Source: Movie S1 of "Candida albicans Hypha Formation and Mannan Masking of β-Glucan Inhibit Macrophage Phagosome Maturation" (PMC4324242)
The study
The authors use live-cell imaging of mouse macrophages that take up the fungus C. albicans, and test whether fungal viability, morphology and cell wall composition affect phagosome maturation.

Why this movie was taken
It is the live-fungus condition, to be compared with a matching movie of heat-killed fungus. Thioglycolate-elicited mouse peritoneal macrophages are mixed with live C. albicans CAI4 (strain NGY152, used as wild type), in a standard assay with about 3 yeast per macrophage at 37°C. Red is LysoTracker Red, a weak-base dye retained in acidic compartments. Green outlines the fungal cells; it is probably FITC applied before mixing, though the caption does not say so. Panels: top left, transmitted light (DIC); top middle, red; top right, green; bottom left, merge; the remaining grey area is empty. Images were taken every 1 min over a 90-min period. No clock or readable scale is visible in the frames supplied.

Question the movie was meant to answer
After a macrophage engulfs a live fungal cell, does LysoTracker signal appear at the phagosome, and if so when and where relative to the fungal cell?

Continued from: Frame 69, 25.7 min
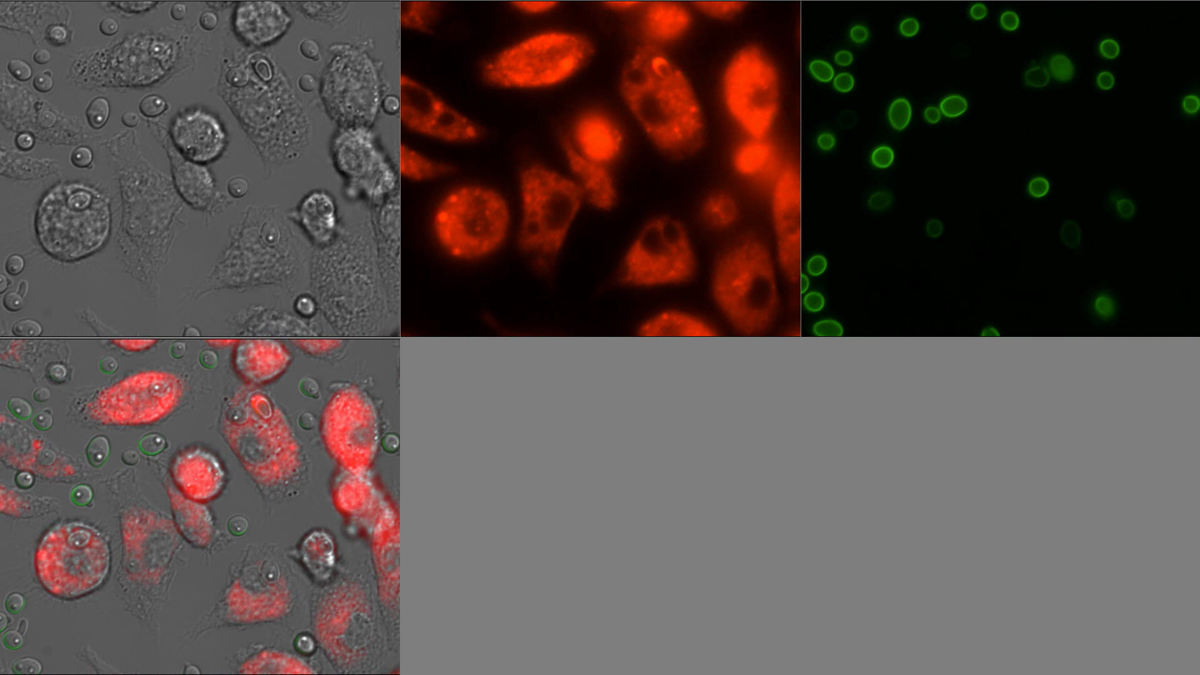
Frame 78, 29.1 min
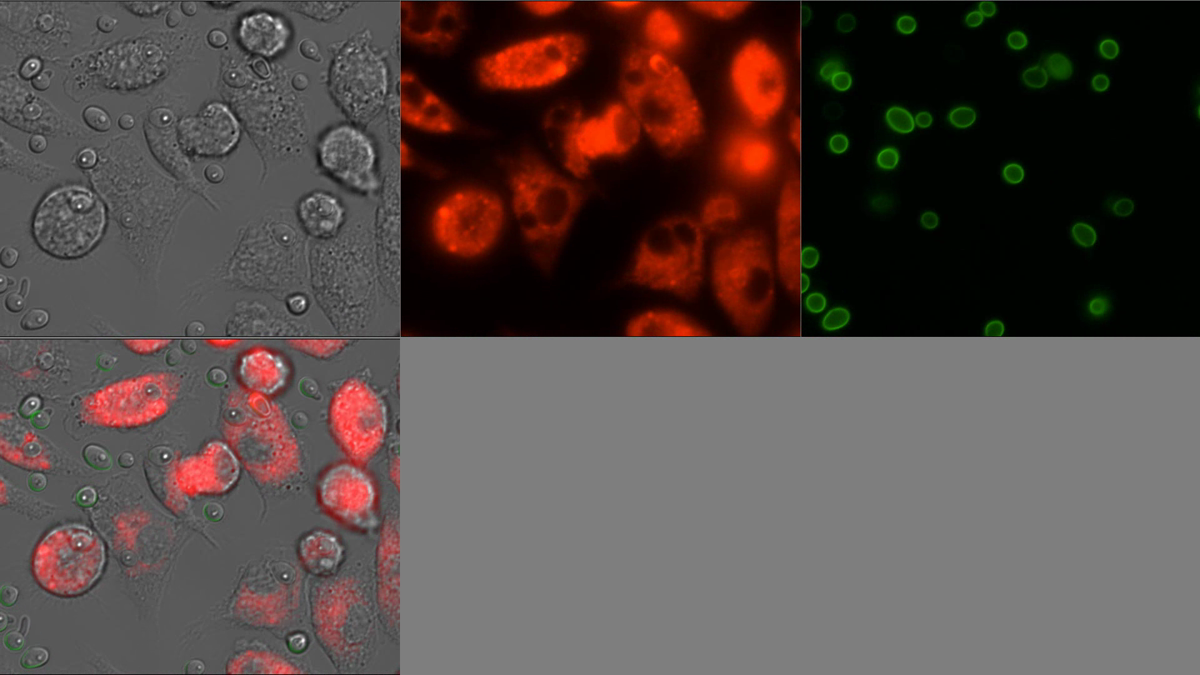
The small elongated macrophage is now probably taking up a yeast, caught at an early stage. From about 27 min it spreads a thin, LysoTracker-poor margin toward the yeast, and by 29.1 min sparse acidic cytoplasm borders a dark gap around it while the fungal wall is only starting to dim. An open or recently closed cup would explain this, so that border should not be read as phagosome acidification. At the upper-left field corner another macrophage arrives and encloses a yeast by about 28 min; that wall dims over the next minute. The rounded neighbour of the small elongated cell loses its smooth outline and pushes out lobes, suggesting cortical remodelling or a start to spreading.

In the lower macrophage, the quenched yeast's wall brightens about threefold at 29.1 although its gap stays within the cell. In the upper-left macrophage the wall is bright at 27–28.4 and lost again by 29.1. Opposite changes at the same moment in neighbouring cells argue against a common focal shift; local changes in phagosome pH fit better, if the label is FITC.

The central macrophage keeps a LysoTracker cap and rim around its original yeast. The second macrophage from the left still has an unfilled gap, and the rounded leftmost cell lacks a ring. Outside, the germ tube in the lower-left cluster keeps lengthening.

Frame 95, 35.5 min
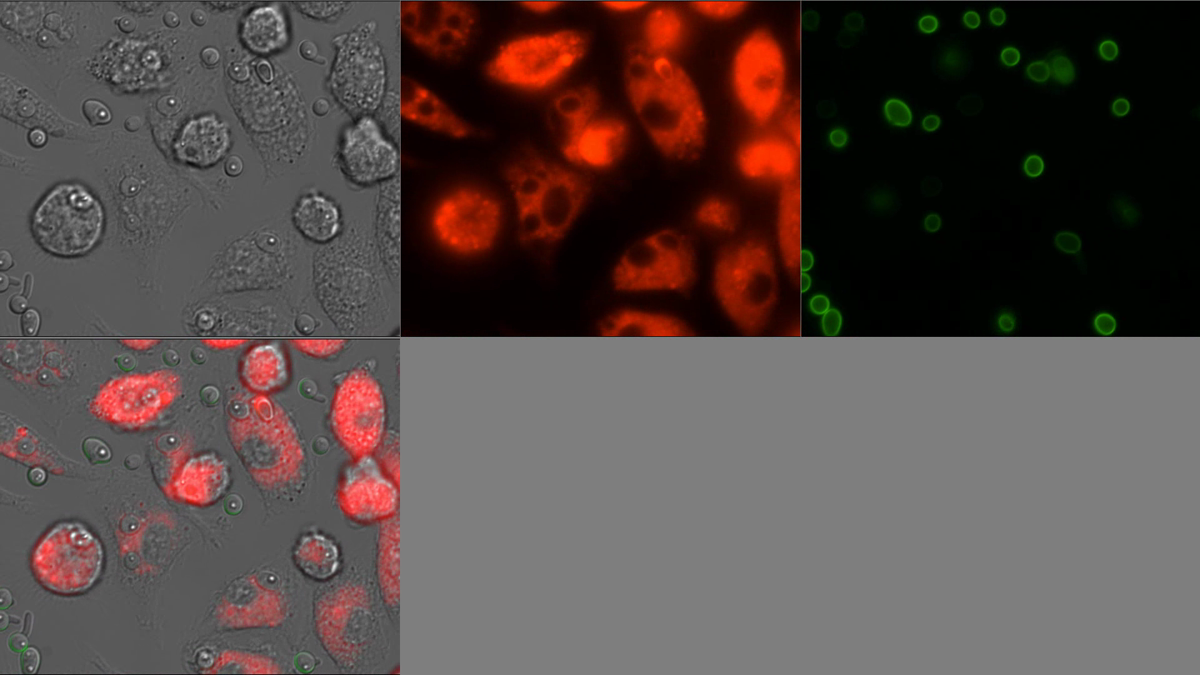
The macrophages continue to take up yeast while some of the live fungi grow. The second macrophage from the left has probably engulfed the yeast touching its edge: a new LysoTracker-poor gap opens around a wall that is still fairly bright at 31 min and very faint by 33. By 35.5 the fungal outline lies well inside, and the gap, though sharply bordered, remains unfilled.

The small elongated macrophage completes its capture. The wall falls more than tenfold between 29.1 and 31.8 min and stays faint, and LysoTracker forms a nearly closed loop around the yeast. Acid quenching, if the label is FITC, together with vesicles arriving at a sealed phagosome would explain both, although cytoplasm closing around the yeast could add to the loop. The corner macrophage takes a second yeast, whose wall dims by about 35 min. The central macrophage's cap and rim persist.

The lower macrophage's yeast loses its regained brightness abruptly at 31.0, so that bright spell lasted only one to two minutes.

Outside the macrophages, two yeasts in the lower-left cluster carry germ tubes with almost no wall label, the longer about one yeast diameter. New wall made after labelling would be unstained. Another free yeast beside the upper-right macrophage has a pointed outgrowth.

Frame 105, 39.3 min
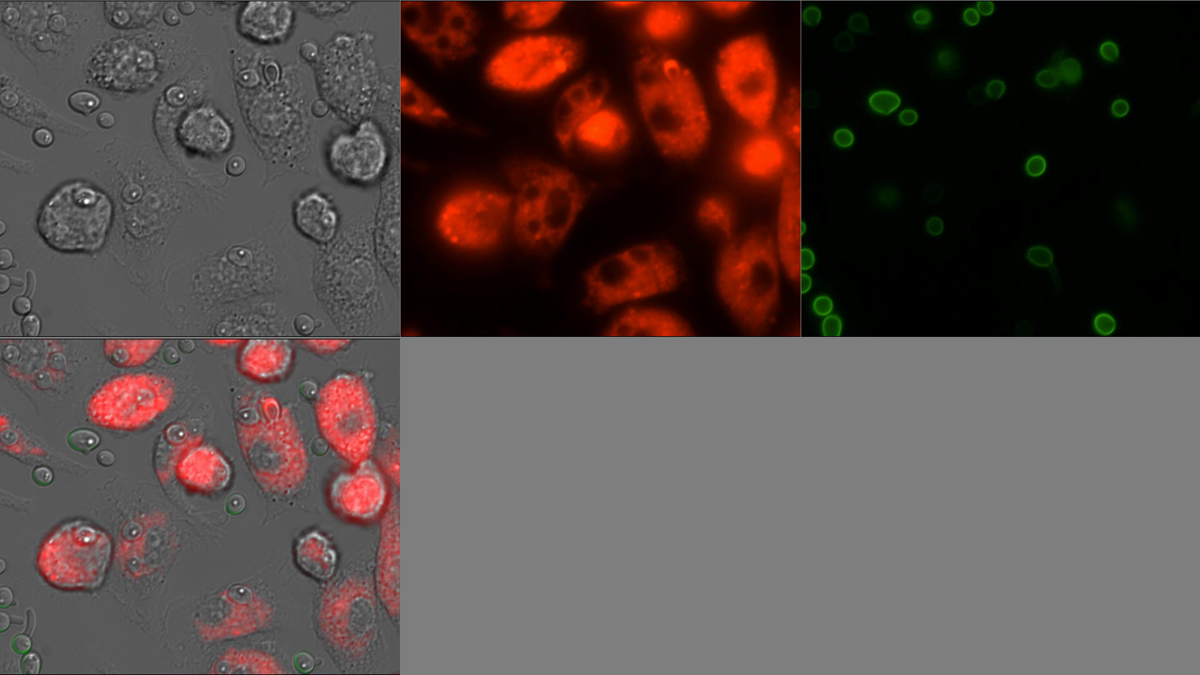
The small elongated macrophage takes in a second yeast. At 37.4 min a bright-walled yeast reaches its thin outer margin; by 38.2–39.3 a second LysoTracker-bordered gap encloses it beside the first, and its wall has started to dim. The single loop thus becomes two adjoining loops because another fungus has arrived, and the first yeast's wall stays faint within its own loop.

The lower macrophage carries its yeast along as it crawls, which supports internalisation. The cell stretches sideways from about 37 min, and the wall, now at roughly a third of its brightness before uptake, travels with a sharply bordered gap. From about 36 min a faintly labelled tail trails from this yeast. It is probably a germ tube, or the part of the phagosome drawn out around one, and its presence suggests that this fungus is growing inside its host.

The central macrophage's cap and rim persist around a narrower body, still the clearest LysoTracker-positive phagosome; the fungus may have turned. The second macrophage from the left keeps unfilled gaps. The rounded leftmost cell bulges to touch it, without a clear ring. By 39.3 the upper-right macrophage meets the free yeast that carries a pointed outgrowth.

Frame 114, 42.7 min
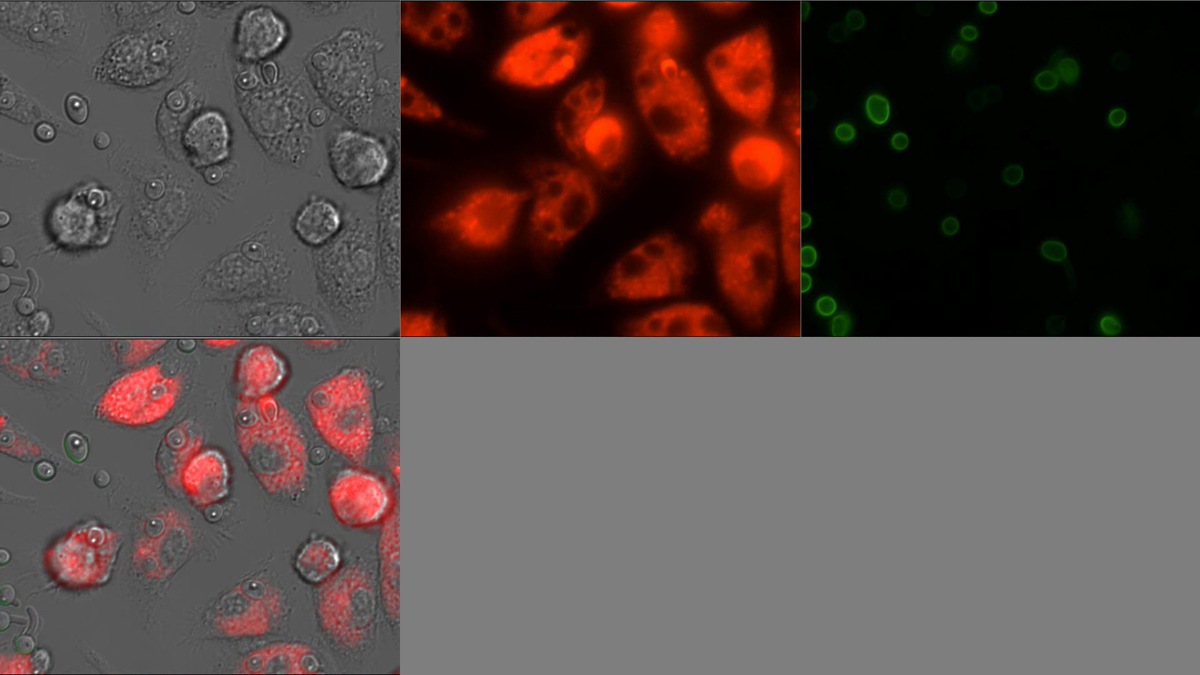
The upper-right macrophage engulfs a live yeast that had already grown a pointed outgrowth. The yeast reaches the cell edge at 39.3 min, blurs as it moves inward, and by 42.0 lies in a new LysoTracker-poor gap with a sharp but very faint wall, about a tenth as bright as before. Germ-tube growth therefore does not prevent uptake or, if the label is FITC, rapid acidification. In the small elongated macrophage the second yeast's wall also becomes faint by about 40 min.

The rounded macrophage's neighbouring yeast shifts steadily to its lower edge, and the wall, bright until 42.0 min, dims sharply by 42.7. A faint LysoTracker process borders it, but closure cannot be seen.

The leftmost rounded outline becomes angular. By 42 min a rough rounded body overlies a smoother outline, so two macrophages may be stacked there rather than one changing shape.

The central macrophage's cap and rim persist, while the gaps in the second-from-left and lower macrophages remain unfilled. The lower cell's yeast keeps its tail as both shift, supporting a germ tube.

Outside, the longer germ tube in the lower-left cluster is curved and about one and a half yeast diameters long. A macrophage enters just below this cluster.

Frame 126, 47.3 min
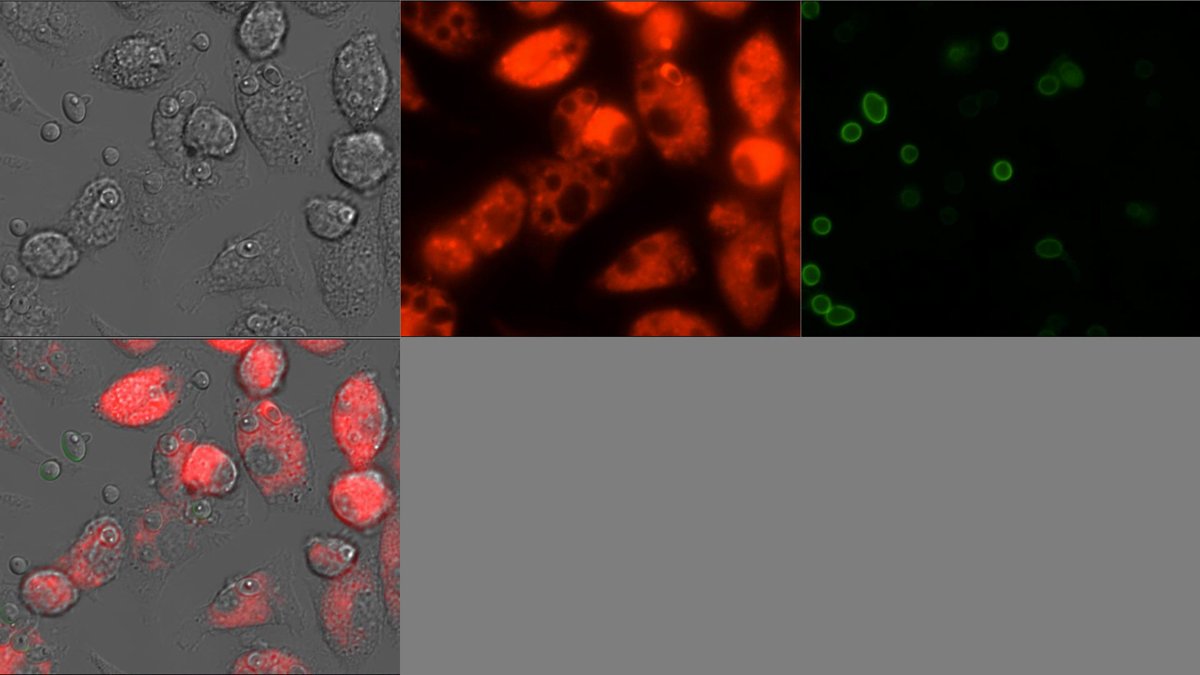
Live yeasts are still being captured, and their walls dim almost at once. The upper-right macrophage engulfs its second yeast: a notch indents its LysoTracker-filled cytoplasm at 43.9 min around a bright wall, and between 44.6 and 45.4 that wall falls more than tenfold as the yeast moves in and the gap shrinks, while the first yeast beside it is unchanged. If the label is FITC, that is acidification within about a minute of closure. The upper-left elongated macrophage takes in a second yeast in the same way between 42.7 and 44.6.

The macrophage rising into the lower-left yeast cluster shows several sharp gaps where fungi lie, but their walls stay bright, so these may be cups not yet sealed.

The leftmost outline separates into a rounded and an elongated macrophage between about 44 and 46.5 min, so it was probably two overlapping cells; the elongated one carries a dim-walled yeast.

The yeast below the rounded macrophage regains its bright wall by 44.6. By 46.5 the second-from-left macrophage has spread to it and a gap opens there, its own older gaps still unfilled.

The central macrophage's LysoTracker cap and rim persist, now broader, probably because the fungus turned. Outside, a large yeast carries a small outgrowth, likely a bud.

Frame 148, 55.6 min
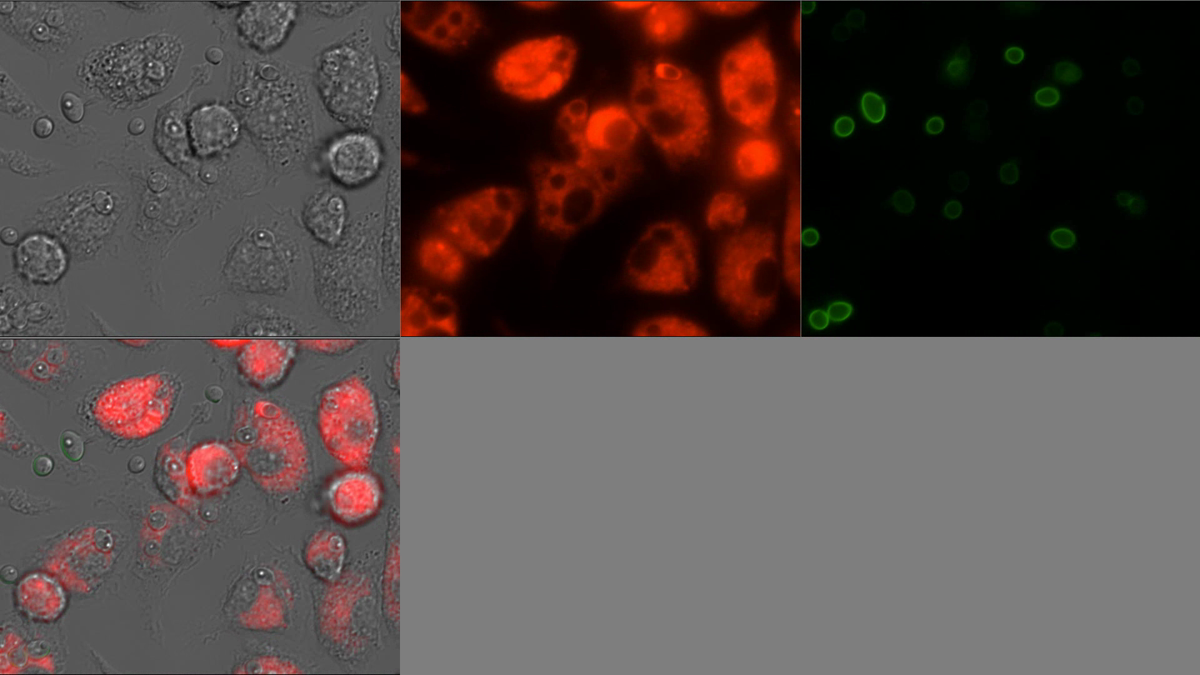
Phagosomes that had dimmed their yeasts now switch repeatedly between dim and bright. The second-from-left macrophage's newest yeast dims at 49.2 min, brightens at 49.9 and is dim again from about 52, all within one sharp LysoTracker-poor gap. The central macrophage's second yeast, unringed, also switches more than once between 49 and 54. Outlines stay sharp and neighbours do not change together, so brief losses of phagosome acidity fit better than focus, if the label is FITC. Similar 'pH flashes' are known from macrophages holding growing C. albicans [PMC6134096].

Inside two macrophages the fungi are probably growing. In the elongated cell beside the leftmost rounded one, a tube leads from its dim-walled yeast at 51–54 min, and a faint labelled tail follows it. In the lower macrophage the tail is lost as the yeast's wall switches at 51–54, but a narrow LysoTracker-poor band still curves from the yeast's gap through the cytoplasm, as a germ tube would. A similar band curves through the upper-left macrophage.

The small elongated macrophage again shows clear LysoTracker loops around faint yeasts. The central cap and rim persist.

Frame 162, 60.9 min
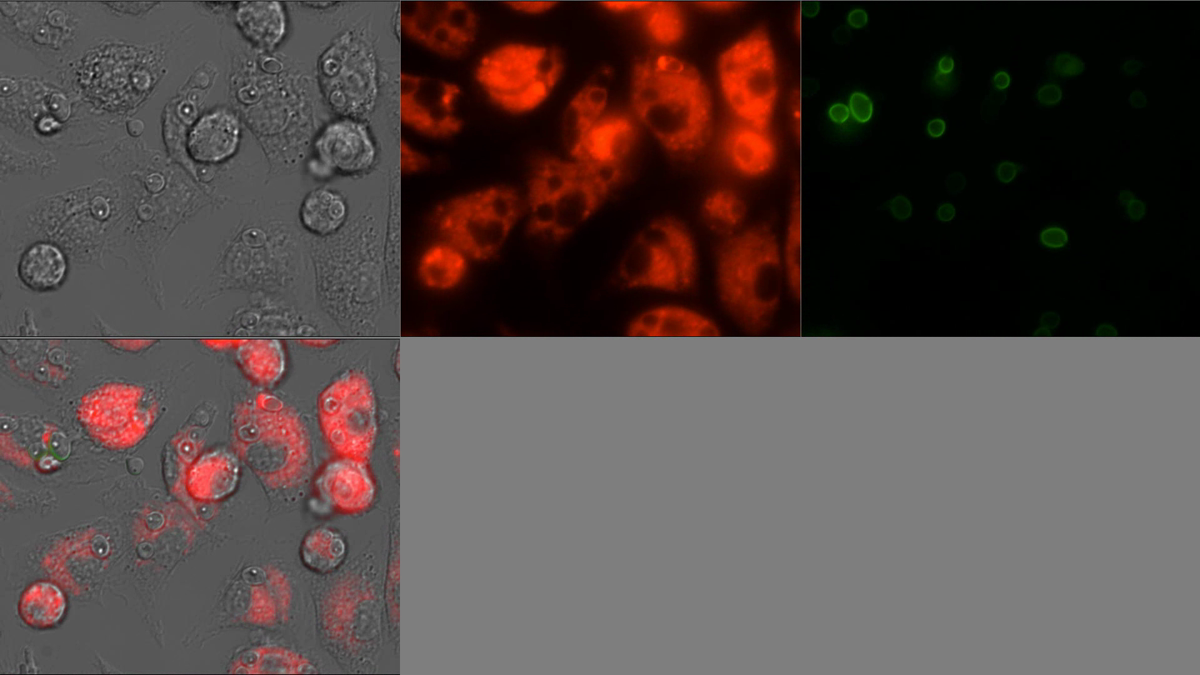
Another macrophage is moving in on live yeasts. From about 57.5 min it spreads inward from the left field edge, and by 59–60.9 it reaches an outside pair, with a third, refractile yeast lying higher beside them. Bright LysoTracker puncta collect beside and between the pair. The cell may be delivering acidic vesicles to a forming cup, but the walls stay bright and closure is not visible, so this is not phagosome acidification.

In the upper-left macrophage, the yeast captured at about 44 min had stayed dim; at 59.0 its wall becomes bright in one step and remains so, while the older yeast beneath it stays blurred. If the label is FITC, this phagosome has probably lost its acidity. The LysoTracker-poor band curving through this cell is now distinct, consistent with a filament growing inside.

The small elongated macrophage stretches away from its rounded neighbour as another free yeast shifts to its tip, probably drawn in by membrane contact, and keeps its looped gap.

The central yeast's LysoTracker cap and rim persist near the cell edge, while the second-from-left and lower macrophages still contain unfilled gaps. The small right-hand macrophage rounds up, and its larger rounded neighbour pushes out a smooth, bleb-like lobe.

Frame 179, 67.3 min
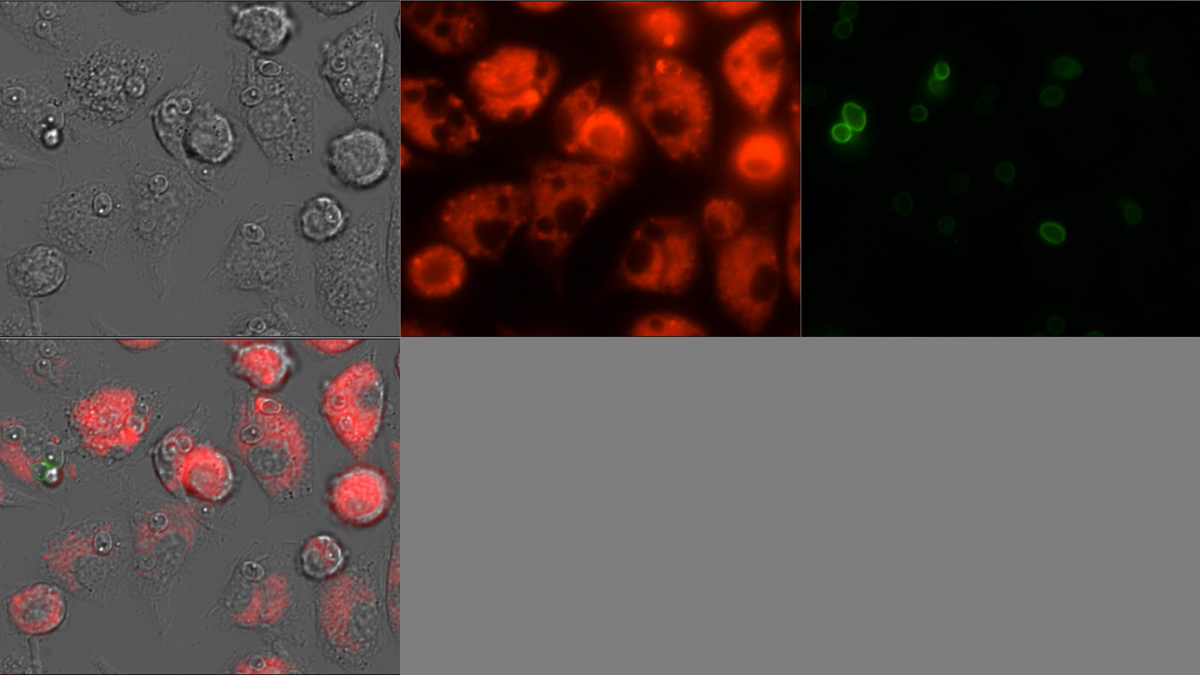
The macrophages are still capturing live yeasts. The small elongated macrophage has probably taken in the yeast at its tip: that wall is bright at 60.9 min, dims by 62–63 and stays faint as the cell draws into a broader shape with two neighbouring LysoTracker-bordered gaps. At 64.7 an older, refractile yeast in the same cell brightens for about a minute. A free yeast also shifts to the lower border of the large granular macrophage at upper left, where a gap forms and the wall dims by 67, probably another uptake.

More dimmed yeasts flash. In the upper-right macrophage one wall is bright only at 62–63, and in the elongated cell beside the leftmost rounded one the wall brightens at 64.7, each while adjacent yeasts stay dim. Brief loss of acidity in single phagosomes explains this better than focus, if the label is FITC.

The left-edge macrophage has spread around the bright-walled pair, and LysoTracker-poor gaps open there with puncta along its margin. The unchanged walls suggest cups that are not yet sealed or acid. The third yeast beside them carries a germ tube.

The lower and second-from-left gaps stay unfilled, while the central cap and rim persist. The large right-hand macrophage withdraws its lobe and rounds up. The leftmost rounded cell shows a dark centre without a wall signal, most likely its nucleus.

